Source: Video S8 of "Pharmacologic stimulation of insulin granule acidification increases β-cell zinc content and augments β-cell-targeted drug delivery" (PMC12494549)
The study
The authors look for compounds that change the zinc content of insulin-producing β-cells, ask which signalling pathways control it, and test whether this affects delivery of a zinc-binding drug.

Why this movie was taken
It is one of a set of five (vehicle, GR-46611, cAMP, the Epac2 inhibitor ESI-05, the PKA inhibitor H89) on cAMP signalling and zinc. By file order and caption this is the 10 µM cAMP condition; nothing printed in the frames confirms it. Islets from Ins2-Cre ROSA mT/mG mice were dispersed, plated and left to attach for 24 h. Green is membrane EGFP, marking β-cells; non-β-cells carry mTomato, but the caption lists no red channel here. Blue is TSQ, a membrane-permeable dye that fluoresces with zinc. Dye and treatment were added together just before imaging on an Operetta CLS. Single panel, about 4 h in all; the caption says 50 frames, the file has 60, so the interval is uncertain. No clock or scale bar.

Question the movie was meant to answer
How does the TSQ signal in islet cells behave over time when cAMP is added?

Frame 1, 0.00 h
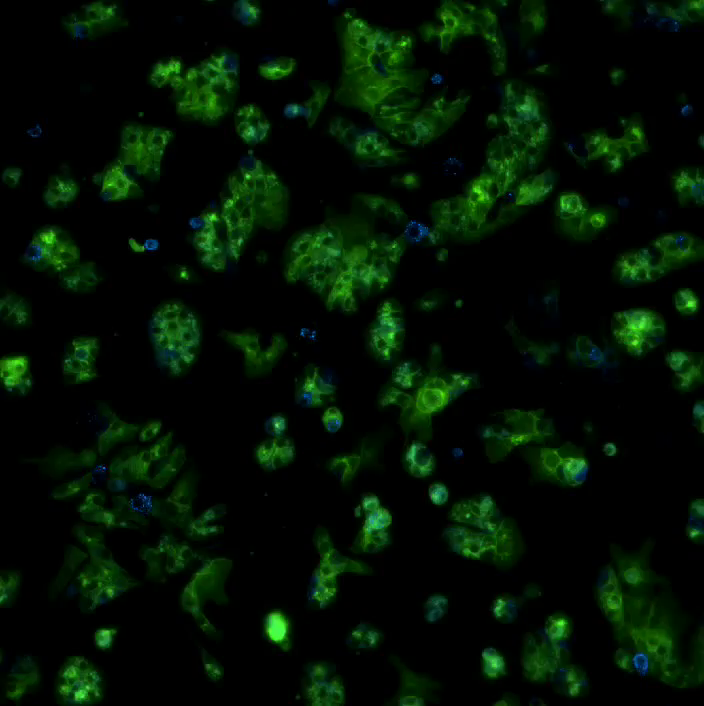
The β-cells here have reattached after islet dispersal, some as compact, islet-like clusters, others as spread sheets or single rounded cells. Membrane EGFP, switched on by Ins2-Cre, outlines them and also marks internal membranes, leaving nuclei as dark holes. β-cells are unusually zinc-rich because ZnT8 pumps zinc into insulin granules, where it helps pack insulin into hexamers, and exocytosis releases both together. In β-cells generally, cAMP acting through PKA and Epac2 potentiates that exocytosis, so it could drain granule zinc; it could also alter zinc transport or granule supply. TSQ tracks the balance as dye-accessible zinc, not insulin itself. Added cAMP crosses membranes poorly, so a weak effect would not rule out the intracellular pathway.

At this start, TSQ is faint and diffuse in most β-cell clusters, somewhat stronger in certain rounded cells. The strongest signal comes from scattered cells with little or no EGFP, many speckled with puncta, which suggests zinc in vesicles. These may be other endocrine cells, acinar cells or macrophages, unrecombined β-cells, or dying cells; without the mTomato channel I can't tell. Because dye and cAMP went in together just beforehand, low β-cell signal probably reflects incomplete loading at least partly, and early brightening will not by itself mean zinc gain.

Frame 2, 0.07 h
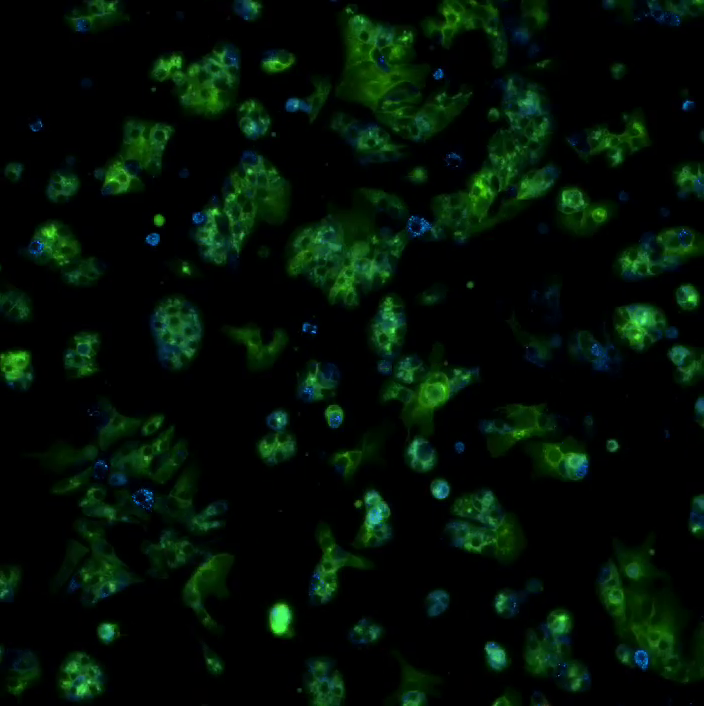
Both β-cells and EGFP-poor cells take on more TSQ signal within these first four minutes or so. Rounded β-cells and those in small clusters brighten most clearly, well-spread β-cells hardly change, and several EGFP-poor cells that were almost invisible can now be made out. A rise in such different cell types at once is what dye still crossing membranes and binding zinc already present would give. A cAMP-driven zinc gain is not excluded, but this movie alone cannot separate it from loading.

The gap between rounded and spread β-cells may simply be geometry, since a rounded cell stacks more granules in the light path, though granule content may also differ. In several cells the puncta stand out more sharply, supporting a vesicular zinc pool, although a small focus shift could add to this. β-cell clusters keep their outlines, and I see no loss of TSQ that would suggest granule zinc being released.

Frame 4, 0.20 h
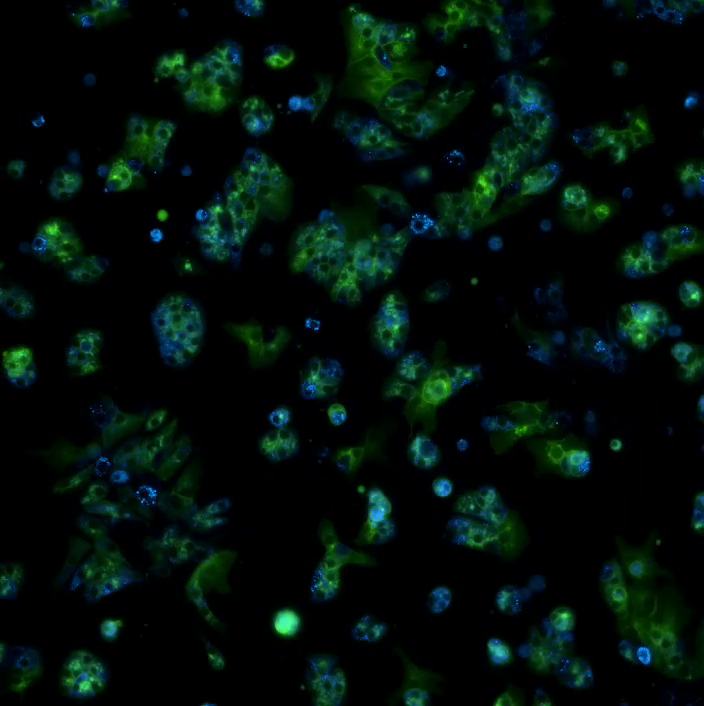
TSQ signal keeps building in β-cells and EGFP-poor cells alike over these eight minutes, still without visible loss from any population, so dye loading remains the simplest explanation. The rise is gradual, and a little clearer in the second half. It now reaches well into the β-cell clusters, where TSQ fills the cytoplasm around nuclei that stay dark and puncta sharpen along several cluster edges. That pattern fits zinc held in granules or other vesicles.

Spread β-cells with thin, broad cytoplasm still gain least, although some in the loose sheets now show perinuclear signal. Rounded EGFP-poor cells beside the clusters emerge with a diffuse glow, partly because they sit out of focus. EGFP looks slightly dimmer, perhaps from a little bleaching, a focus change or the way the two signals are blended, which exaggerates the shift toward TSQ in β-cells but cannot explain the rise in EGFP-poor cells.

One intensely EGFP-bright cell goes from elongated to round, probably a loosely attached cell turning or rounding up.

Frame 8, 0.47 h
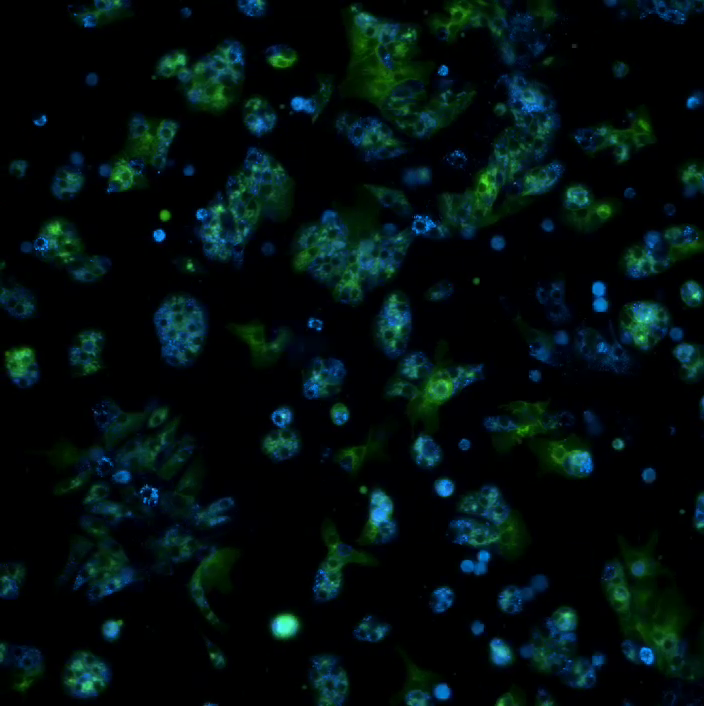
Β-cells keep gaining TSQ signal gradually, and EGFP-poor cells do too, so no population yet shows zinc loss from granule release. In the compact clusters, TSQ now fills more of the cytoplasm around dark nuclei, with puncta persisting, while the broad, spread β-cells still lag. Because both cell types rise together, loading still explains this. In other cells TSQ is loaded over about 30 minutes (PMC10141224), but in the vehicle movie of this set TSQ goes on rising well beyond that, so a continued rise here would not by itself point to cAMP.

The abrupt change is the arrival of loose, round, EGFP-negative cells, singly and in groups of two or three, all between 0.34 and 0.47 h. They appear already bright in previously empty spaces, so they most likely drifted in and settled rather than gaining zinc in place. Their TSQ is even, without puncta or a dark nucleus, which suggests dying cells with zinc no longer confined to vesicles, though defocus could also smooth it. They would inflate whole-field TSQ without any β-cell response.

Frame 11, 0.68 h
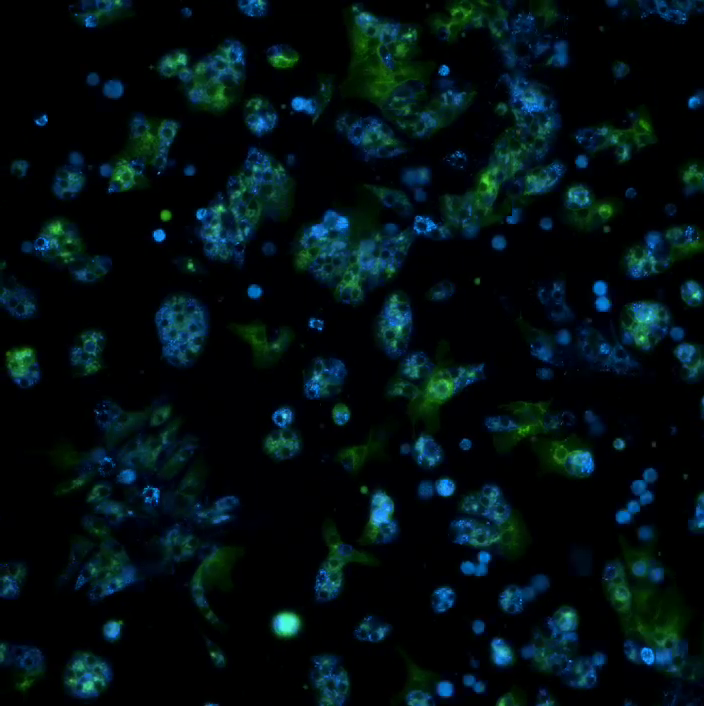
Attached β-cells gain about another fifth in TSQ signal over these 13 minutes, most visibly in the compact clusters. Puncta and dark nuclei persist, and no cluster visibly loses zinc signal. A spread, EGFP-poor cell group also fills in around its nuclei, so the rise is still shared across cell types. Vehicle-treated cells are brightening at this stage too, so late dye entry fits and a specific cAMP effect is not yet needed.

The larger change is again cell arrival. Four evenly labelled, EGFP-negative round cells join a resident one in a short chain between 0.61 and 0.68 h, without the gradual brightening expected of zinc gain in place. Such uniform, chain-forming cells could be blood cells carried over from the islets as well as the dying cells I suggested earlier.

Some appear over attached β-cells: the upper edge of the large central cluster brightens abruptly by 0.54 h, with round, bright profiles, probably settled cells. Such overlap could be misread as a β-cell zinc response.

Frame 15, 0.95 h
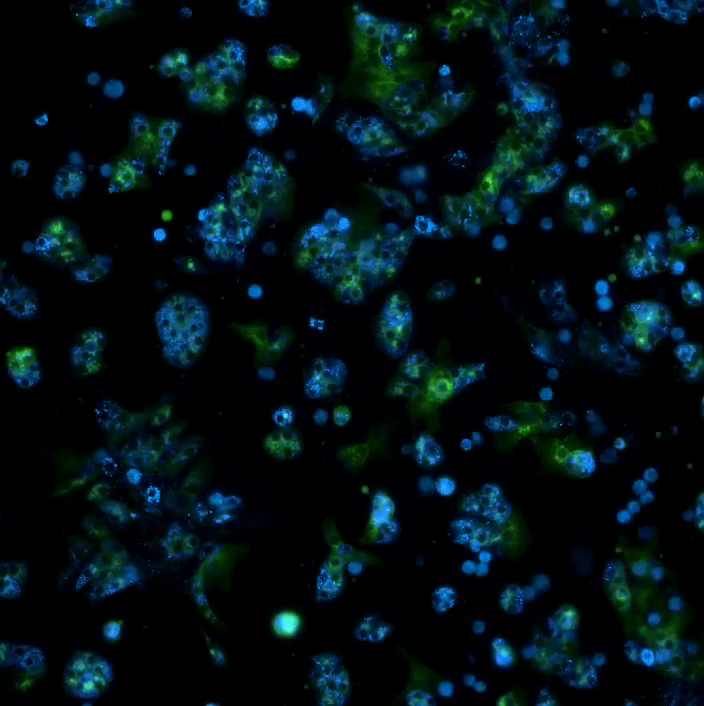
The attached β-cells are still gaining zinc signal, but unevenly. TSQ rises by roughly 8 to 16% over these 16 minutes, and puncta in the compact clusters look slightly crisper around the still-dark nuclei. The vehicle movie of the set is also rising here, so continued dye entry remains enough, and there is no cluster-wide fall of the kind heavy granule release should cause.

On the side of the field holding the long cluster and the chain of settled cells, the rise is running out. The upper part of the long β-cell cluster has stopped gaining and slips by a few per cent after about 0.8 h, and the EGFP-negative chain dims by under a tenth. Both cell types slowing together suggests a change in zinc or dye shared by that neighbourhood rather than β-cell secretion alone.

EGFP-negative round cells keep settling, beside the long β-cell cluster and a branched β-cell group by 0.75 h, then near other attached cells up to 0.95 h. Most stay put without spreading, as expected of passively sedimented cells. Several tiny EGFP-positive bodies with little TSQ also appear, probably membrane fragments or blebs shed by β-cells without zinc-rich granules.

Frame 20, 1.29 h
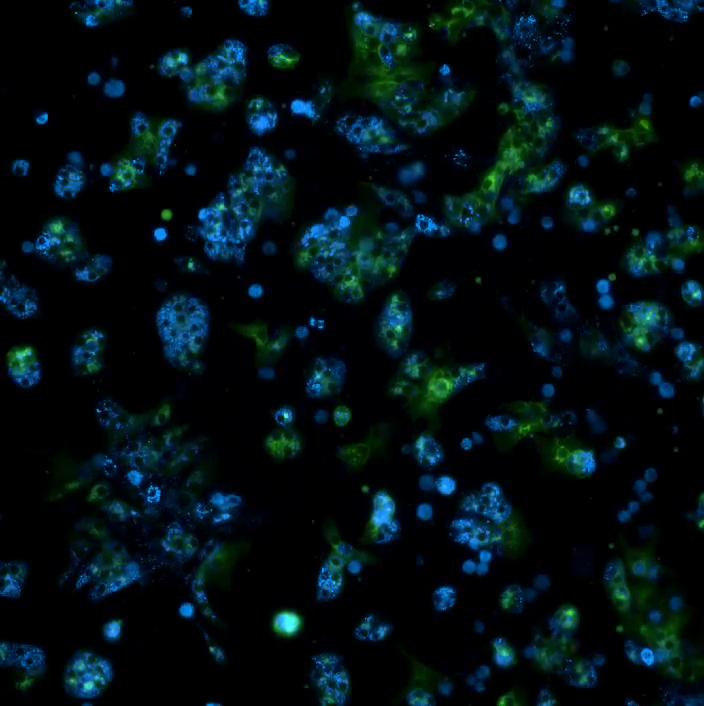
Β-cells now divide into two groups by position. Those on the side of the long cluster lose about a fifth of their TSQ signal over these 20 minutes, while those on the opposite side gain about 15% and the middle is close to its peak. The upper part of the long β-cell cluster drops by more than a quarter, leaving EGFP more prominent, and its neighbours follow, so this is a regional decline rather than one cell leaving or going out of focus. In the vehicle movie TSQ is still rising at this time, so the fall is not built into the imaging.

The EGFP-negative chain on the same side loses nearly 40% of its signal where it sits, as do other settled cells nearby. Cells without β-cell identity fading in step argue against insulin-granule release as the main cause; zinc or dye leaving all cells there fits better. New round cells still land, including a pair by 1.02 h and two singles by 1.08 h.

In an EGFP-poor group above the long cluster, the haze thins and scattered puncta stand out by about 1.15 h, suggesting that vesicle-held zinc resists the loss. Most compact clusters farther away keep puncta and dark nuclei.

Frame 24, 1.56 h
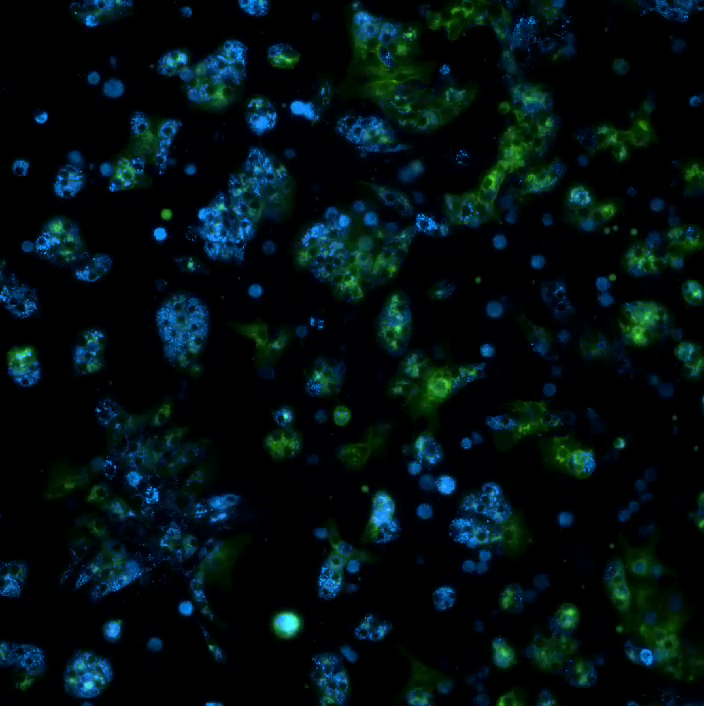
TSQ loss deepens in β-cells on the long cluster's side, by nearly 40% in these 16 minutes, and is spreading inward: clusters nearer the middle now fall by about 15%, while those on the far side still edge upward. The fading clusters lose mostly diffuse TSQ, and some puncta persist, so the zinc pool that shrinks first is probably cytosolic or protein-bound rather than granular. Spread, EGFP-poor cells in the same area fade too, so cAMP-driven granule release cannot be the whole explanation. Bleaching by the imaging alone is also doubtful, because vehicle-treated cells keep brightening over the same period. Dye or zinc loss advancing across the dish fits the order best, though what starts it is not visible.

EGFP-negative round cells keep settling, with at least five singles landing between 1.36 and 1.56 h. They arrive brighter than the chain, which is now at little more than a third of its peak, and than a settled pair that also fades. Suspended cells have thus kept signal that settled neighbours lost, so the loss may depend on conditions near the dish bottom or on illumination after settling.

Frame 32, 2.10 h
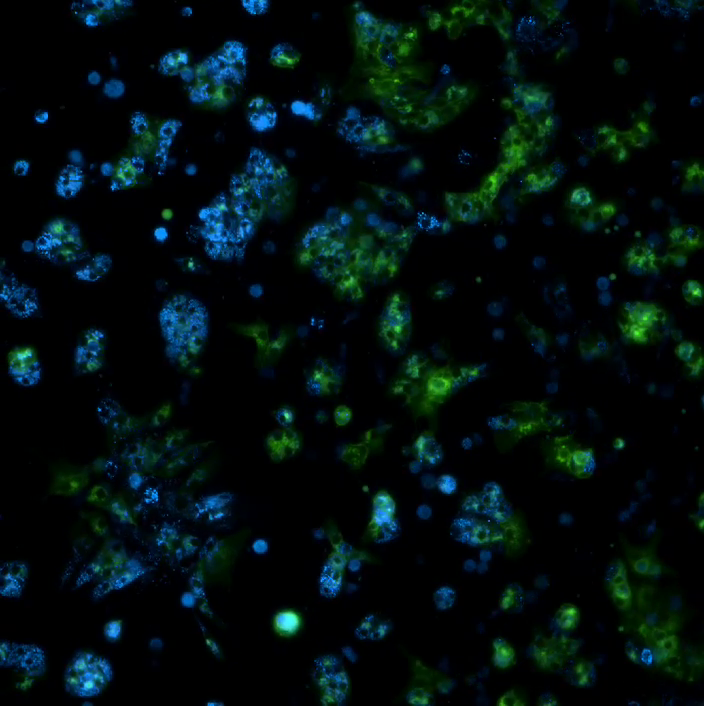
The β-cells keep diverging by location. Those in the long cluster, the branched group and neighbouring clusters lose about another third of their TSQ signal, gradually and without a sudden drop, while most compact clusters on the opposite side stay within a few per cent and keep bright puncta. EGFP-negative settled cells near the fading β-cells also dim, whereas several near the bright clusters hold their signal. Because the loss follows position more than cell type, dye or zinc leaving cells in one region explains it better than β-cell granule release. A fixed illumination pattern is less likely, since the vehicle movie shows no such gradient and no decline. EGFP outlines stay crisp in the fading cells, making simple defocus unlikely too. cAMP-driven secretion could still contribute, but it should not dim EGFP-negative cells.

The steady signal of settled cells beside bright clusters shows that they do not all fade simply with time after arrival. Sedimentation seems to be slowing, with only a few new bright cells landing, one on a β-cell cluster by 1.69 h and another in open space by 1.90 h. Some spread β-cells reshape their thin edges, and one near the field's centre shows a clearer process, so these remain motile and probably viable.

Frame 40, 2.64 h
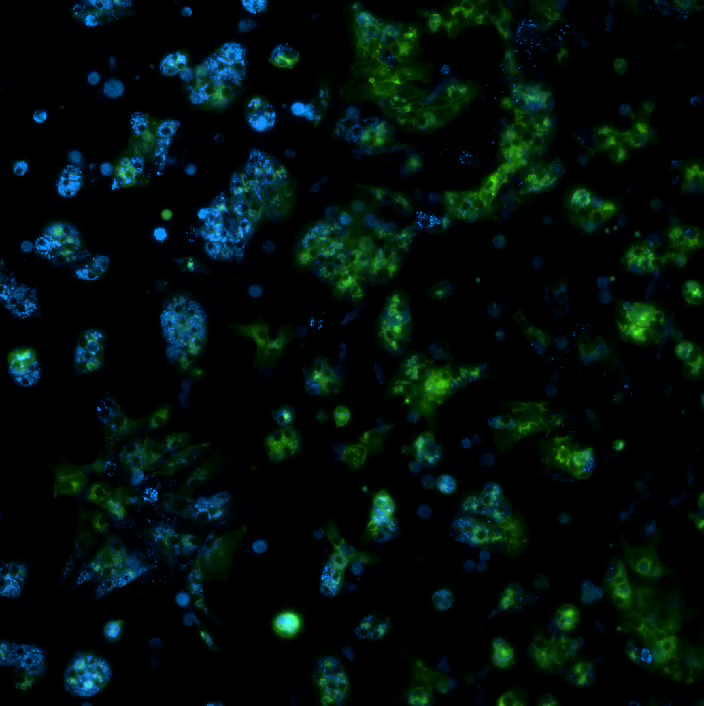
TSQ loss moves into β-cells of the other half of the field. The large loose colony loses nearly a quarter of its signal in these 32 minutes, and the two-lobed and oval clusters begin or continue a slower fall of just under a tenth. The compact group beside the trio of settled cells, already about half down, loses another third while many puncta persist, so granule zinc there is probably lost more slowly than the diffuse pool. Only the farthest clusters hold or still gain. β-cells given the same cAMP therefore respond at different times according to position, which argues against a uniform secretory response.

The EGFP-poor group above the long cluster behaves differently: its puncta brighten by about 60% while its diffuse haze fades. Zinc or dye is probably being concentrated in vesicles such as lysosomes, although debris on the cells is possible.

A new trio of EGFP-negative cells lands by 2.37 h on the fading side, bright at first, then dims clearly by 2.64 h, while settled cells on the brighter side stay bright. Fading after arrival is thus local.

One strongly EGFP-positive β-cell in the central branched group no longer shows a dark nucleus, probably because it rounded up or was overlapped.

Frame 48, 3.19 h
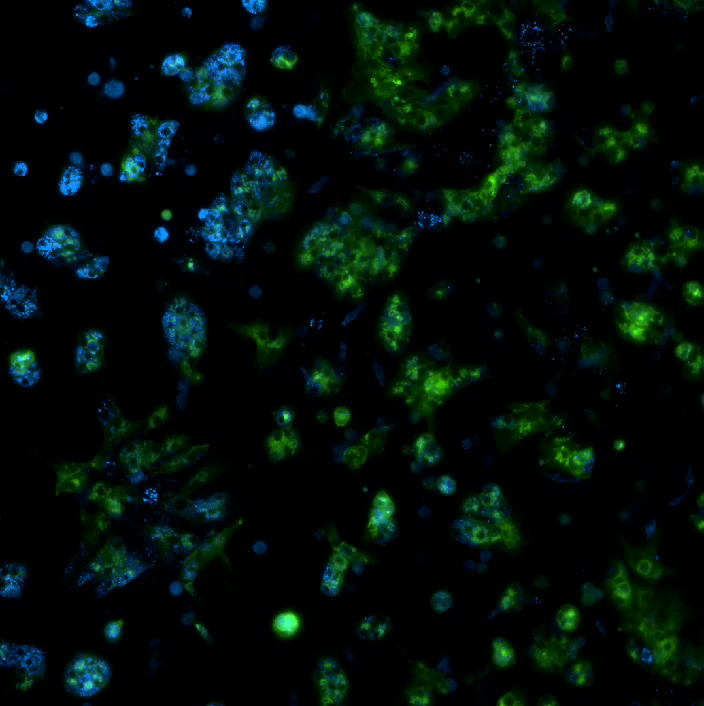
A spread β-cell at the edge of the large, loose colony is remodelling its shape. Its broad, thin EGFP-positive sheet gradually narrows from about 2.85 h into a brighter, elongated body ending in a pointed process by 3.12 to 3.19 h. Retraction of a lamella with polarisation, probably driven by actomyosin, fits best. The brighter EGFP then reflects membrane gathered into less area, not new expression. cAMP can alter cell shape, but one cell among many static ones makes ordinary motility as likely.

TSQ loss continues in this colony, now down to about half its peak: diffuse signal drops while puncta persist, most clearly in one speckled, EGFP-poor cell. Settled EGFP-negative cells nearby dim too. The two-lobed cluster also loses about 15%, so the decline has passed well into the side that was bright, and only the farthest β-cell clusters stay near their peak with strong puncta.

In the EGFP-poor group above the long cluster, puncta keep brightening and now line the cluster's margin, against an almost dark background. That suggests a vesicular pool filling or being retained as the diffuse pool empties. I see no clear new landings. Some faint, slender EGFP-poor cells on the fading side shift position, suggesting motile non-β-cells such as fibroblasts or macrophages.

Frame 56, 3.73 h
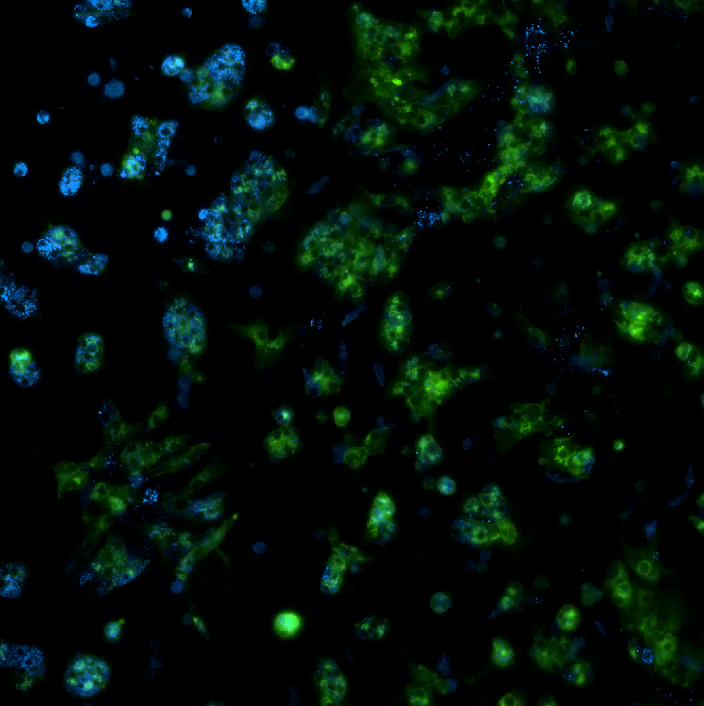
TSQ loss continues in β-cells on the side that stayed bright longest. The large two-lobed cluster, the oval cluster below it and a small compact one nearby, all fading for an hour or more, each lose about a further fifth, mainly as diffuse signal, leaving discrete puncta and clearer EGFP. Much vesicular zinc therefore probably remains while a diffuse dye-zinc pool shrinks. The farthest clusters fall by only about 5%, and the settled EGFP-negative cells lying among them dim little too, as does a heavily punctate EGFP-poor cell. β-cells and non-β-cells in the same place thus still behave alike, so position remains a better predictor than β-cell identity. A β-cell contribution such as secretion or zinc export is possible but not singled out here.

Puncta of the EGFP-poor group above the long cluster brighten further, to about three times their level at 2.10 h, so zinc signal is not falling in every compartment.

The remodelling β-cell at the loose colony's edge continues to narrow into a straighter spindle with a bright tip, consistent with retraction and polarisation. In an EGFP-poor cell on the fading side, puncta shift into a compact streak, probably as the cell moves or its vesicles redistribute. Most other cells keep their shape and attachment, so widespread death is unlikely to explain the decline.

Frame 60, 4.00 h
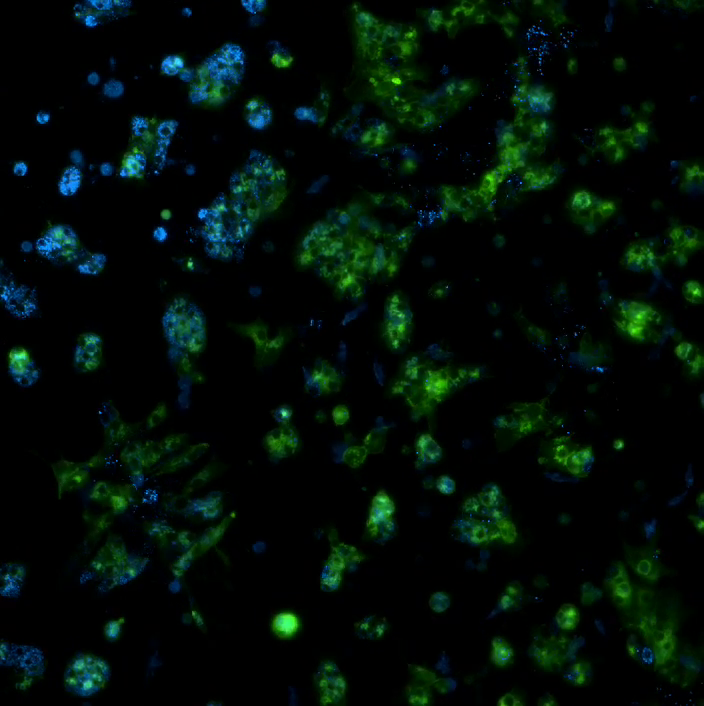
The β-cells that were still bright keep losing TSQ in these last 16 minutes, by about 10 to 15% in the two-lobed, oval and farthest clusters, while those on the long cluster's side are already near their floor. Puncta look a little softer as well, but EGFP detail softens with them, so this is probably focus. Bright puncta and dark nuclei remain on the brighter side, so some vesicular zinc appears to be retained. In other cell types TSQ also binds zinc still held by proteins (PMC10141224), so the shrinking diffuse signal could be dye-protein complexes being lost rather than a fall in free zinc. Bright puncta in EGFP-poor cells show that punctate zinc need not mean insulin granules; lysosomes are possible.

The remodelling β-cell holds its spindle shape and bright tip, so its retraction has slowed or stopped, and its neighbours stay attached.

Over four hours β-cell TSQ rose everywhere, peaked at about 0.9 h on one side and 1.9 h on the other, and fell to about 16% and 78% of those peaks. The vehicle movie rises throughout, so loading followed by routine bleaching does not explain the fall. Something in this cAMP-treated dish does, but the shared fading of EGFP-negative cells shows it is not β-cell secretion alone.

